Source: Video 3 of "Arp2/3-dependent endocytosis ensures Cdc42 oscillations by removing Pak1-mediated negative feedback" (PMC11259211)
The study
Schizosaccharomyces pombe is a rod-shaped yeast that grows from its two cell ends. The authors combine live imaging, actin inhibitors, mutants and mathematical models to ask how branched actin and endocytosis relate to the GTPase Cdc42 and its regulators, including the kinase Pak1, which binds active Cdc42.

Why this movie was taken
It is the solvent control (DMSO; 0.1% in the methods) for a companion movie of a cell treated with CK-666, an inhibitor of the Arp2/3 complex. One interphase cell expresses Pak1-mEGFP, which reports where Pak1 kinase is. Single panel, one channel; the grey scale appears inverted, so darker means more signal. Time-lapse epifluorescence (widefield), one frame every 30 s for 20 min, played at 7 frames per second; the printed clock runs from 00:00 to 00:20 and appears to be hours:minutes. No scale bar is visible in the frames supplied. Whether the frames are projections, or were denoised like the related figure montages, is not stated for the movie.

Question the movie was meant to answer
Where is Pak1 in a control cell, and does its level at each of the two cell ends change over time, and if so how?

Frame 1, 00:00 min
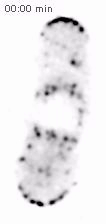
This fission yeast cell sustains two growth zones, one at each rounded end. Known from other work, Cdc42-GTP at each tip directs exocytosis and actin assembly; positive feedback through scaffold and GEF concentrates it, while GAPs help keep the sides inactive. Pak1 binds active Cdc42, so Pak1-mEGFP at a tip is an indirect report of Cdc42 activity, and Pak1 is also thought to feed back negatively. In earlier studies, the two ends competed for a shared pool of polarity factors and active Cdc42 fluctuated between them. Arp2/3 builds the branched actin that drives endocytosis, and CK-666 blocks it in the companion cell. With DMSO alone, this cell should show the normal behaviour.

At the start, Pak1 occupies both ends, so the cell is already bipolar, but unequally: one tip carries a dense, nearly continuous cap, while the other holds separate cortical clusters with a gap near its apex. One frame cannot say whether that imbalance is stable or a moment in a fluctuation. Weaker puncta lie along the sides and flank a signal-free region at mid-cell, probably the nucleus excluding Pak1. Some may be cortical nodes, where Pak1 has been reported, though widefield blur leaves their depth uncertain.

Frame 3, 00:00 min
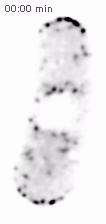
Pak1 at each tip is being remodelled within about half a minute (one frame step, with the clock still at 00:00), far too quickly for cell growth to account for it. The stronger tip's almost continuous cap has broken up along one shoulder into separate clusters, while the other shoulder stays dense. At the opposite tip the clusters have rearranged too: the gap near the apex is narrower, but one flank has faded. That end shows no clear gain, so this is not yet evidence of Pak1 shifting from one tip to the other.

Probably Pak1 is exchanging between membrane and cytosol as local patches of active Cdc42 form and decay. Endocytosis and exocytosis may also reshape the patches, though a small focus change could contribute. The puncta along the sides have also largely changed pattern. That weakens the idea that they are long-lived nodes, which in other work are rather stationary. The signal-free region at mid-cell persists, consistent with the nucleus.

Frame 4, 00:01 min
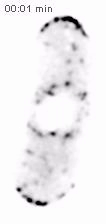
The stronger tip rebuilds its Pak1 cap within about one frame step: the clusters on its broken shoulder partly rejoin, and on the opposite shoulder the dense arc reaches farther down the flank. The fragmentation noted earlier was therefore a brief fluctuation, not the start of a loss. At the opposite tip, Pak1 redistributes within the end: a strong cluster on one side of the apex disappears, leaving weak remnants, while those on the other side intensify and merge. Probably, patches of active Cdc42 are gaining and losing Pak1 locally, with neighbouring patches perhaps competing, though lateral movement or a focus change could contribute. Neither tip gains at the other's clear expense, so nothing yet shows exchange between ends.

Puncta again border the presumed nucleus, in a new arrangement. Some span the cell's width, so they may be internal structures, such as vesicles, rather than cortical nodes; without known depth, this is a guess.

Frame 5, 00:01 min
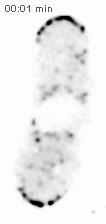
The less occupied tip regains Pak1 on the side of its apex that had just emptied. A strong cluster now sits beside the apex where only weak remnants were, while the clusters on the other side remain and partly fuse, so Pak1 spans more of this end. Local loss was therefore reversible within one frame step, probably because a new patch of active Cdc42 recruited Pak1 from the cytosol; lateral spread from the neighbouring patch or a focus change could also contribute.

The stronger tip redistributes Pak1 too: its dense shoulder thins and withdraws from the flank, while the opposite shoulder fills in. The two ends are now more alike, but the stronger tip shows no clear net loss, so competition between ends remains unproven.

Many side puncta change again, yet a few beside the presumed nucleus stay in place, so my earlier doubt about stable cortical nodes may not apply to all of them.

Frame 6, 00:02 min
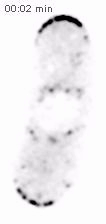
The stronger tip concentrates Pak1 again: its clusters fuse into a thick, nearly continuous cap running from the apex down one shoulder, and the other shoulder also fills in, raising its apparent level by more than a quarter. Probably positive feedback is drawing neighbouring patches of active Cdc42 together and recruiting more Pak1 from the cytosol.

The opposite tip both splits up its Pak1 and loses about a third of it. Its large patch beside the apex shrinks, the cluster across the apex lengthens while its outer neighbour fades, and only the clusters on the other flank strengthen slightly. The two ends, which had become more alike, are clearly unequal again. A gain at one end with a comparable loss at the other fits competition for a shared pool, though this is a single interval and saturated signal in the caps hides their true levels.

Puncta still line both borders of the presumed nucleus, mostly rearranged, while several along the sides have faded.

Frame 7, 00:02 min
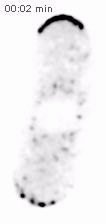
The stronger tip completes its Pak1 cap: the remaining breaks close, leaving one unbroken arc from shoulder to shoulder. The arc's ends barely move, so Pak1 is filling in an existing zone rather than spreading down the sides, as expected if positive feedback merges neighbouring patches of active Cdc42.

Over the same interval the opposite tip gathers its Pak1 into four compact clusters with little further loss. The elongated patch across the apex shrinks to a small spot and the paired clusters on the far flank give way to one, but a strong cluster now occupies the apex, where there was a gap. The clear opposite change therefore belongs to the previous interval; here one end rises by about a fifth while the other stays low, which is compatible with a shared pool but adds little to the case. The cap is saturated, so a true transfer of Pak1 is unproven.

Most puncta along the sides and beside the presumed nucleus have now faded: their area has fallen more than tenfold since the start, whereas the cytosolic haze has lost only about a third and one tip has gained. Pak1 is probably leaving transient cortical or internal structures, although bleaching contributes.

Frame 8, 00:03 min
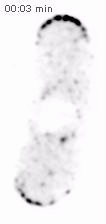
Both ends shed Pak1 together, right after the stronger tip completed its cap. There the continuous arc thins and breaks into beads along one shoulder, stays densest from the apex down the other, and gains only faint clusters farther down both flanks, a net loss of about a quarter. This is consistent with the negative feedback attributed to Pak1 following a peak of active Cdc42, though the movie does not show that cause directly and a focus change could soften the cap.

The opposite tip, already low, loses nearly a third more. Clusters on one side of the apex draw together into an almost linked row, but the compact apical cluster is gone, its neighbour across the apex weakens, and only a faint new spot appears on the far flank. Pak1 released from the stronger cap has therefore not been captured by the other end within this step, which weakens the case for direct exchange; it may have returned to the cytosol.

One strong punctum now sits beside the presumed nucleus, perhaps a node or an internal structure.

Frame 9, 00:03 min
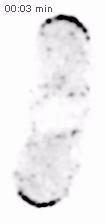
The less occupied tip assembles its first nearly continuous Pak1 cap, the largest gain at this end so far, within one frame step. The separate clusters on one side of the apex fuse, the apical gap fills, and the arc continues a short way past it, while the isolated cluster on the far flank disappears. That mix of gain and loss is hard to explain by focus alone. Probably active Cdc42 reinforced itself across neighbouring patches and recruited cytosolic Pak1.

The stronger tip, which thinned one interval ago, shifts its Pak1: one shoulder loses most of its beads and a gap opens beside the apex, while the arc stays dense and reaches farther down the other shoulder. A partial loss at one end followed by a large gain at the other revives the case for competition over a shared pool. However, the stronger tip shows no clear net drop now, and both caps are saturated, so transfer remains unproven.

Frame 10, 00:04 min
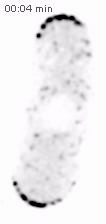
The stronger tip swings its Pak1 from one shoulder to the other within about one frame step. The shoulder that had just lost most of its beads gains a row of compact clusters, the gap beside the apex fills, and the dense arc down the opposite shoulder retreats toward the apex. Probably active Cdc42 patches form on one side as others decay, with Pak1 exchanging through the cytosol.

The opposite tip breaks up its newly completed cap: a dense patch remains near the apex, one side separates into clusters reaching farther up the flank, and the other thins to faint beads. Both ends have now fragmented soon after their fullest cap, as delayed negative feedback would predict, though two cases could be chance.

The stronger tip redistributes without clear net gain, so this is weak support for exchange between ends. Because both tips shift toward the same side of the cell, slight rolling or a focus change could contribute.

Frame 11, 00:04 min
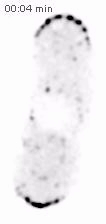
The less occupied tip gathers its Pak1 back around the apex within one frame step, without regaining any. Its dense patch extends across the apex and joins a strengthened cluster on the side that had held only faint beads, while the strong clusters on the opposite flank vanish or fade to remnants, leaving a slight net fall. Probably positive feedback favours active Cdc42 at the apex while outlying patches lose Pak1 to the cytosol.

The stronger tip disperses and loses more: its dense arc splits into beads with a gap at the apex, the far bead on one shoulder fades, and new beads extend down the other, for a net loss of nearly a quarter. Because neither end gained, this interval gives no support to exchange between ends, although the two tips are now closer in level. Both tips again shift toward the same side, now the opposite one, so rolling or focus remains a possible contributor.

Most side puncta fade; one strong punctum lies beside the presumed nucleus.

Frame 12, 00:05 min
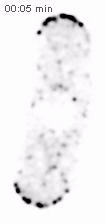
The less occupied tip disperses its Pak1 within about one frame step. Its continuous apical cap splits into separate clusters, and new ones appear up both flanks, strongest on the side that had held only faint remnants. Probably the central patch of active Cdc42 loses Pak1 while outlying patches recruit it from the cytosol. Gains on both flanks are hard to explain by cell rolling alone, although sharper focus could make the beads more distinct.

The stronger tip does the opposite: its beads fuse into a dense arc that fills the apical gap, leaving a new gap just to one side, while beads down one flank fade. The ends have thus swapped which is compact and which is spread out, yet both rise modestly, by roughly a sixth at the stronger tip and a tenth at the other. Patch organisation and total Pak1 at an end can therefore change independently, and nothing here suggests exchange between ends.

The strong punctum beside the presumed nucleus is gone and another appears across the cell, so it was probably not a stationary node.

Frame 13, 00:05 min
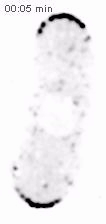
Both ends consolidate Pak1 within the same frame step. The less occupied tip, dispersed one interval ago, fuses its separate clusters into a dense, unbroken apical cap, while the strong clusters on both flanks fade or disappear. The stronger tip closes the gap beside its apex and joins its clusters into one arc, with two beads left on one shoulder and a faint spot beyond the other.

Probably positive feedback favours active Cdc42 near each apex while outlying patches lose Pak1 to the cytosol. The simultaneous change weakens the apparent alternation between compact and dispersed ends that I described last time. It also gives no support to transfer between ends over this interval, although saturated caps hide the true levels.

The presumed nucleus is more sharply outlined, and many internal puncta fade into an even cytosolic haze. A focus change may therefore have sharpened both caps, but it less readily explains apical gain alongside flank loss.

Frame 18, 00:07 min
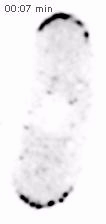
The less occupied tip reorganises its Pak1 cap over about two minutes while keeping nearly the same amount. Pak1 first thins on one shoulder and builds up on the other, then the arc breaks into beads across the apex. Finally, within about one frame step, strong clusters return on the thinned shoulder, so Pak1 now spans a wider zone in discrete patches. Its apparent level dips and recovers by no more than about a sixth and ends where it began. Probably the central patch of active Cdc42 decays while flanking patches recruit Pak1 from the cytosol. Because the end as a whole does not empty, this is local turnover between patches rather than negative feedback dismantling a peak.

The stronger tip stays well occupied while its densest region moves off the apex onto one shoulder, back, and then onto the other, leaving two separate clusters behind. In the last step the two ends gain Pak1 on opposite sides of the cell, which weakens rolling as a shared explanation. For these two minutes both ends are fairly high together, so they are not simply trading Pak1. Side puncta keep turning over, so most are not stable nodes.

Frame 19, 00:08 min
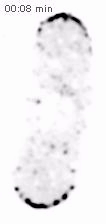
The two ends briefly change places: the less occupied tip edges ahead for the first time because the stronger tip loses about a fifth of its Pak1 within one frame step. At the less occupied tip, the beads on one side of the apex fuse into an unbroken arc, those on the other shoulder merge or regroup into two large clusters, and smaller spots appear higher on both flanks. The dense apical area grows, but the net gain is small, so this is mostly consolidation. Probably active Cdc42 is reinforcing itself at the apex while patches at the margins recruit cytosolic Pak1.

At the stronger tip, the dense shoulder thins to weak remnants and a bead, while the arc extends across the apex and thinly down the opposite shoulder, with faint spots farther down both flanks. A clear loss at one end beside a small gain at the other agrees in direction with competition, but the gain is far too small to account for the loss. The wider spread at both tips could partly reflect focus.

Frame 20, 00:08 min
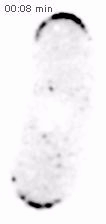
The less occupied tip loses much of the Pak1 it had just gained, while the stronger tip thickens its cap, all within about one frame step. At the shrinking end, the two large clusters on one shoulder and the beads beyond them give way to a faint smear, and the apical patch narrows and splits in two. Only a bead and a separate spot higher up remain on the other flank. At the stronger tip, Pak1 fuses into a thick arc from the apex down one shoulder and fills much of the other, while the faint outlying spots disappear.

This is one of the clearest opposite changes so far, and it strengthens the case for competition over a shared pool. Probably active Cdc42 reinforces itself at one end as patches decay at the other, with Pak1 exchanging through the cytosol. Saturation prevents a balance of gain against loss, and because many internal puncta also fade, a focus or tilt change could contribute.

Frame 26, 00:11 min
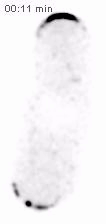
The less occupied tip loses about half its Pak1 over about three minutes, in uneven steps, while the stronger tip swings widely above it. At the weaker end, beads first gather on one flank, then over about a minute they spread and fuse into a broad arc with extra clusters on both sides, a rearrangement with only a small gain. The main loss follows in a single frame step, about a minute before the end, when that arc contracts to a few clusters around the apex. After a brief re-joining, the apical arc collapses to a faint smear, leaving one compact cluster and a short streak up one flank. Probably active Cdc42 patches decay at the apex while new ones form at the margin.

The stronger tip widens and narrows its cap, reaches its highest level so far as an unbroken shoulder-to-shoulder arc, then in the last step loses over a third, mainly from its shoulders, keeping a dense apical patch. Both ends therefore fall together at the close, and the loss at the weaker end was not matched by a gain at the other in the same step. This weakens the simple competition I favoured last time. The presumed nucleus is also less sharply outlined, so defocus may exaggerate the final joint loss.

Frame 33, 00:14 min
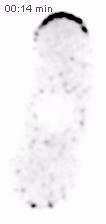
The weaker tip builds its fullest Pak1 cap so far, takes the lead for about one frame step, and then loses most of it in another. Its few clusters give way within one frame step to a dense apical cap while the usual stronger tip still holds its arc. By the next step the stronger tip has broken into beads around a short apical patch, and the rival cap has extended up one flank. The stronger tip then recovers while the other keeps its full cap, so both ends are high together at 00:13. In the following step the weaker cap collapses to two compact clusters, an apparent loss of more than four fifths, while the stronger tip rises again to a broad shoulder-to-shoulder arc; the two clusters then weaken.

Probably active Cdc42 reinforces itself at one end and draws on a shared cytosolic pool, while delayed negative feedback helps dismantle each peak. The order matters: the stronger tip's recovery began before the other lost anything visible, so this is not a one-for-one trade, though saturation could hide an earlier decline. Uniform defocus cannot readily explain opposite changes, and the cytoplasm beside the collapsing cap stays sharp, although tilt could contribute. I was too quick to downgrade competition last time.

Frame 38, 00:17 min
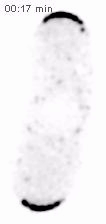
The weaker tip rebuilds a full Pak1 cap over about two and a half minutes, in steps rather than in one jump. From two weak, compact clusters, Pak1 first adds patches around the apex, which enlarge into a row of beads and then merge. Separate clusters next strengthen on both flanks, and by the end a thick, unbroken arc spans the tip. Probably neighbouring patches of active Cdc42 reinforce themselves and recruit cytosolic Pak1, while vesicle delivery could also contribute.

The stronger tip never loses its dense apical Pak1, but its arc narrows and its level falls by nearly half as the other end fills, as competition for a shared pool would predict. In the last step, however, it widens again while the rival cap is completed, so both ends are high together, as they were at 00:13. Competition therefore looks only partial. Sharper focus could exaggerate that final joint rise, but hardly the steady build-up before it.

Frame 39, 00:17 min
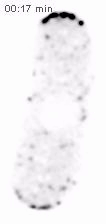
One tip loses most of its Pak1 within about one frame step, right after both ends were high together. Its thick, unbroken arc shrinks to two weak patches near the apex, and faint clusters appear farther up both flanks, outside the old cap. The spread is wider but far sparser, so this is a net loss as well as dispersal. Probably active Cdc42 patches decay and release Pak1 to the cytosol, as delayed negative feedback after a peak would predict, though endocytic removal could contribute.

The opposite tip keeps a dense cap, but its arc becomes beaded and a gap separates it from a strengthened cluster on one shoulder. It shows no obvious gain to match the loss, although saturation could hide one. The joint peak was therefore short-lived, which fits competition between ends without demonstrating transfer. The presumed nucleus is more sharply outlined, so general defocus is an unlikely cause, though tilt remains possible.

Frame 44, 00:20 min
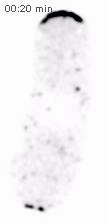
The two ends trade Pak1 twice more, and the tip that began the movie with more Pak1 finishes dominant. Within about one frame step the sparse tip rebuilds a dense cap with clusters up one flank, while the rival arc loses most of its Pak1, shrinking to beads around its apex and one shoulder. The loss I described last time was thus reversed almost at once, too fast for a long inhibitory phase. The stronger tip then regains its arc over about a minute without the other collapsing, so both are high together. In one further step the weaker cap drops to faint spots, and it ends as two compact clusters opposite a thick, unbroken arc.

This is the third time the weaker end has collapsed in one step straight after both ends were high, as at 00:14 and 00:17. Probably self-reinforcing Cdc42 patches share a limited cytosolic pool that cannot support two full caps for long, with negative feedback eroding each peak. Tilt and saturation still limit the case. Over the whole movie Pak1 fluctuates irregularly at both ends around a lasting asymmetry; the ends run opposite mainly in the second ten minutes, and even then many single steps are joint rises or falls.

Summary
In fission yeast, active Cdc42 recruits Pak1 to the growing cell ends. In current models, self-reinforcement concentrates active Cdc42, delayed negative feedback limits it, and the ends compete for shared components (PMC8228308, PMC7464287). In this control cell Pak1 occupied both ends from 00:00, unequally, with puncta along the sides and near the presumed nucleus that mostly faded by 00:02. Clusters at the ends formed, merged and vanished within single 30 s steps, probably through exchange with the cytosol as Cdc42 patches rose and decayed.

One end completed its cap at 00:02 while the other stayed low, in four clusters. Both gained around 00:05 and stayed fairly high until 00:08, when the weaker end briefly led. The weaker end then lost about half its Pak1 by 00:11, built a full cap by 00:13 and collapsed at 00:14. It refilled by 00:17, collapsed, recovered at 00:18 and collapsed again at 00:19. By 00:20 the original leader held an unbroken arc, against two compact clusters. The movie shows these dynamics, not the feedbacks behind them.

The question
Pak1 is concentrated at both cell ends, and its apparent level changes strongly at each. The changes are irregular, lasting from half a minute to a few minutes. One end leads in 36 of 41 time points; the other varies about twice as much relative to its mean. Opposition is real but partial: the two levels are unrelated in the first ten minutes (correlation about 0) and moderately opposite in the second (about -0.4). The steps at 00:02, 00:08, 00:14 and 00:18 show it best, whereas both ends rose around 00:05 and were high together at 00:13 and 00:17. Only half of the single steps go in opposite directions, and no period repeats. Other work describes anticorrelated active Cdc42 with periods of several minutes; one 20 min record cannot confirm a period. Saturated caps compress the measured amplitudes, and nothing here measures transfer.

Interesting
1. The weaker end collapsed three times, at 00:14, 00:17 and 00:19, each time losing over four fifths of its Pak1 in one step straight after both ends were high. Perhaps the shared pool cannot hold two full caps, or a full cap triggers its own removal. The pattern is clear in this cell, but three cases in one cell are few, and tilt is not excluded. Faster imaging of Pak1 with an active-Cdc42 sensor in many cells would show which end moves first.

2. The cell elongated by about 5% in 20 min, and the cortex moved outward steadily and to a similar extent at both ends, even though one usually held less Pak1. Intermittent Pak1 may suffice for growth. I am fairly confident of the elongation, less of each end's share because the cell may drift. Fixed cell-wall marks would test it.

3. Side and internal puncta lost over nine tenths of their area in the first two and a half minutes, while the cytosolic haze fell by only about a third and the leading tip gained Pak1. The CK-666 cell shows a similar early loss, so it is not specific to the solvent control. Pak1 may be leaving cortical nodes, vesicles or stress granules, which it enters when glucose is withdrawn (PMC8318594); mounting stress is a guess, and bleaching contributes. Node, granule and nuclear markers, with bleaching controls, would distinguish these.

